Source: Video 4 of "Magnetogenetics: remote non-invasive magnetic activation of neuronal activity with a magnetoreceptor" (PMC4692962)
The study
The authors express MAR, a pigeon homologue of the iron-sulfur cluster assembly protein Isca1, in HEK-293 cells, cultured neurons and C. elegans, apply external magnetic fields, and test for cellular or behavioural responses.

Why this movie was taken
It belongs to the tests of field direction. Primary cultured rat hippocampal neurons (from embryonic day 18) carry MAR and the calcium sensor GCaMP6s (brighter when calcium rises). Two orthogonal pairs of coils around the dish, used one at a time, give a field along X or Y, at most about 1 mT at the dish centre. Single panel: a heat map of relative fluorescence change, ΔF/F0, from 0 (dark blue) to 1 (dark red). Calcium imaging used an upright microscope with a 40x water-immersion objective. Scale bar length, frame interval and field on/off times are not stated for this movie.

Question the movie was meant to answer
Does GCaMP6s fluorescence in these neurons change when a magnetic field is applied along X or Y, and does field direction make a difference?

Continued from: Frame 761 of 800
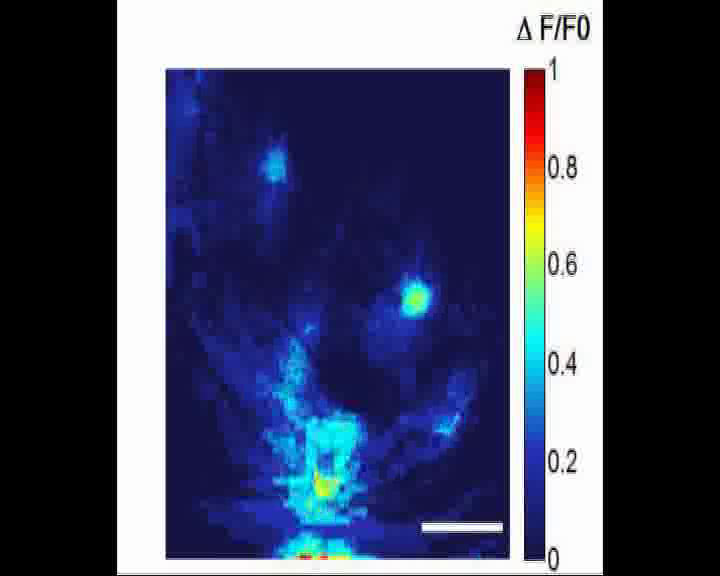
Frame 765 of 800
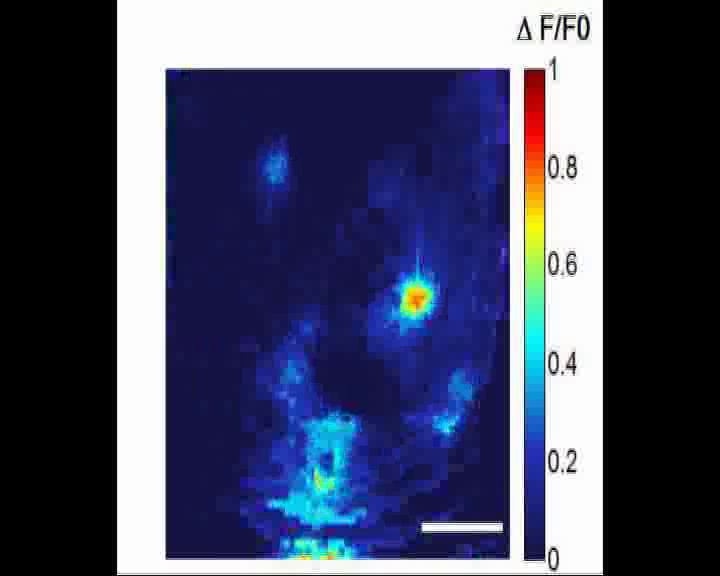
The Y-phase neuron's signal jumps with no field label showing, but this cannot be read as a new calcium pulse on its own. Its soma steps from about 0.6 to nearly 0.8 ΔF/F0 between frames 763 and 765. The thin upper process relights to about 0.2 and the side process brightens slightly, as in its earlier bursts, so a short run of spikes adding calcium to what had not been cleared is possible.

However, the whole field changes in the same step. The compact body, the ragged column and the lower patch dim together on one side, while haze of about 0.1 appears around the neuron and along the border beside it. Cells this far apart would not change so smoothly with position by firing; a shift in focus, position or illumination would do it. A rise in brightness of a tenth around a soma already near 0.6 would itself add about 0.15, most of the jump. The safer reading is that the neuron remains partly loaded with calcium, with any extra entry small.

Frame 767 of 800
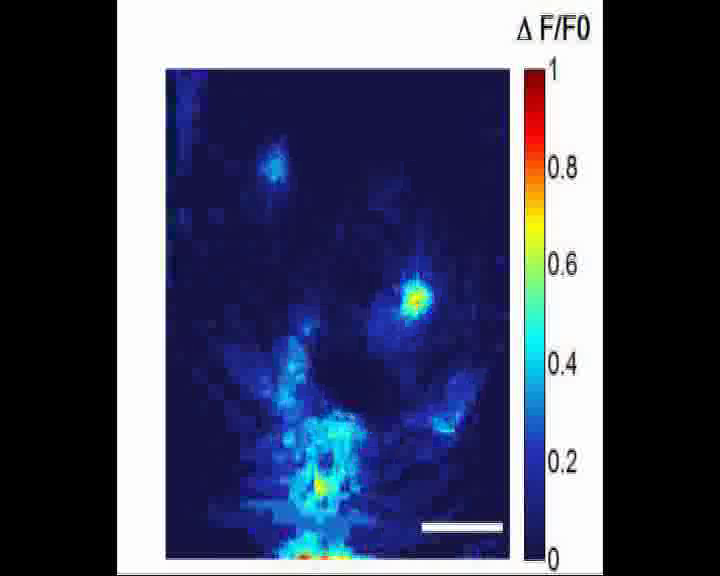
The Y-phase neuron returns close to its plateau within one step, so the jump at frame 765 was probably not a third pulse of calcium. Its soma falls from nearly 0.8 to about 0.65 ΔF/F0 by frame 767, and the thin upper process fades with it. The speed alone does not decide the matter, since this soma lost a similar amount in one step while clearing its first load, when sampling was just as coarse.

The background is more telling, because it reverses together with the soma. Haze beside the neuron vanishes, the compact body, the ragged column and the lower patch strengthen again, and a new haze appears in the opposite corner. A brief shift of focus, position or illumination explains this best. The soma still holds raised calcium with no field label showing. It stays slightly above its level just before the jump, so a small spike-driven input remains possible.

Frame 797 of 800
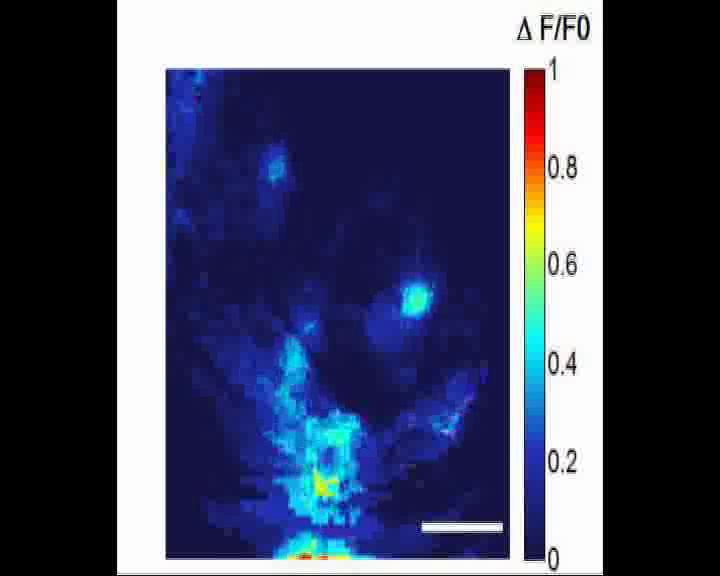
The Y-phase neuron remains partly loaded with calcium, and any further clearance is small. Its soma settles from about 0.65 ΔF/F0 to just under 0.6 by frame 777, which only returns it to its level before the brief field-wide shift, and then holds there through frame 785. It drops to about 0.5 in one step at frame 787, as the far side of the field brightens and the faint upper process vanishes, and then holds through frame 797. Because the drop comes as a step with that background change, a shift in focus, position or illumination probably accounts for much of it. Slow extrusion and ER uptake could contribute, roughly balanced by occasional spikes or release.

The compact body across the field dims only slightly. The lower patch keeps its core near 0.65 to 0.7 and the column above it becomes more solid, without a clear decay or a branching dendrite, so calcium build-up and movement remain unresolved there.

Near the movie's end, X has accompanied strong activity in one neuron, and Y in a different neuron plus a structure at the field border. That could reflect direction preference, but without repeats or controls, spontaneous or synaptic activity explains it as well as MAR.

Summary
Hippocampal neurons keep resting calcium low; spikes and synaptic input admit calcium through voltage-gated channels and NMDA receptors, which brightens GCaMP6s, and pumps, exchangers and the ER then remove it. The field began near baseline (frame 1). The X label appeared at frames 151–153. One neuron became active at frames 183–185, and a second pulse took its soma to about 1 ΔF/F0 at frames 199–201, with signal along its main dendrite. It was clearing before X ended (frames 275–277), lost about a third of its signal every 50 frames, and was nearly at rest by frame 403. The Y label appeared at frames 501–503. A structure cut off by the field border flashed to nearly 1 by frame 537 and faded within about 40 frames. A different neuron then reached the top of the scale at frames 559–561, fell to about 0.75 by frame 601 and rose again by frame 603. After Y ended (frames 625–627) it cleared, stalled near 0.6 from about frame 706, and still held about 0.5 at frame 797. Branching-cell signals probably reflect spike bursts. Ragged patches strengthened even without a field. Several brief steps, including frame 765, changed the whole field at once, so movement, focus or illumination contributes to the weaker signals.

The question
The movie answers this partly. GCaMP6s fluorescence does rise during both fields: in one neuron during X (frames 185–201), and in a border structure and another neuron during Y (frames 537–603). Neither neuron visibly bursts during the other axis, so the pattern is compatible with direction preference. Every strong, abrupt burst falls while a label is showing, none follows field removal, and the first rises come 30–36 movie frames after each label, which a magnetic effect could explain. However, each axis was applied once, X then Y, and there is no control lacking MAR or real field. The later large pulses came roughly 48 and 58 frames after the labels. The authors report neuronal delays averaging 7.8 s (PMC6240619), but without the frame interval these delays cannot be compared with that. The X neuron's decay began before its field ended. In a replication test, neurons oscillated spontaneously without locking to either axis (PMC5352684). Other movies of the study show one neuron bursting after each of two applications, and another bursting after field onset and again after removal; here removal is followed by nothing. A causal effect of MAR or of direction is not shown.

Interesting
1. The Y neuron's soma stalls near 0.6 from about frame 706 to 785, whereas the X neuron declined steadily. Low-rate firing, ER release or strained calcium removal could hold it up. I am moderately sure of the stall and unsure of its cause, since its lit centre shifts meanwhile and its last drop comes with a field-wide change. Patch recording, TTX and ER blockers, with a calcium-insensitive reference dye, would test this.

2. In the X neuron the middle and distal dendrite lose about two-thirds of their signal between frames 225 and 301, while the soma and dendrite base lose about half. A high surface-to-volume ratio, which speeds decay in other neurons' thin compartments (PMC2034355), probably explains this. I am fairly confident for this cell but not for the Y neuron, whose side process falls about in step with its soma. Faster, unclipped imaging while blocking exchangers or pumps would separate geometry from transport.

3. The lower patch grows slowly from before frame 470 and persists to frame 797 without a branching shape. It could be calcium overload in a damaged cell, glial calcium or cell displacement. I have low confidence in any of these. Raw-image registration, a viability dye, an astrocyte marker and no-field recordings would distinguish them.

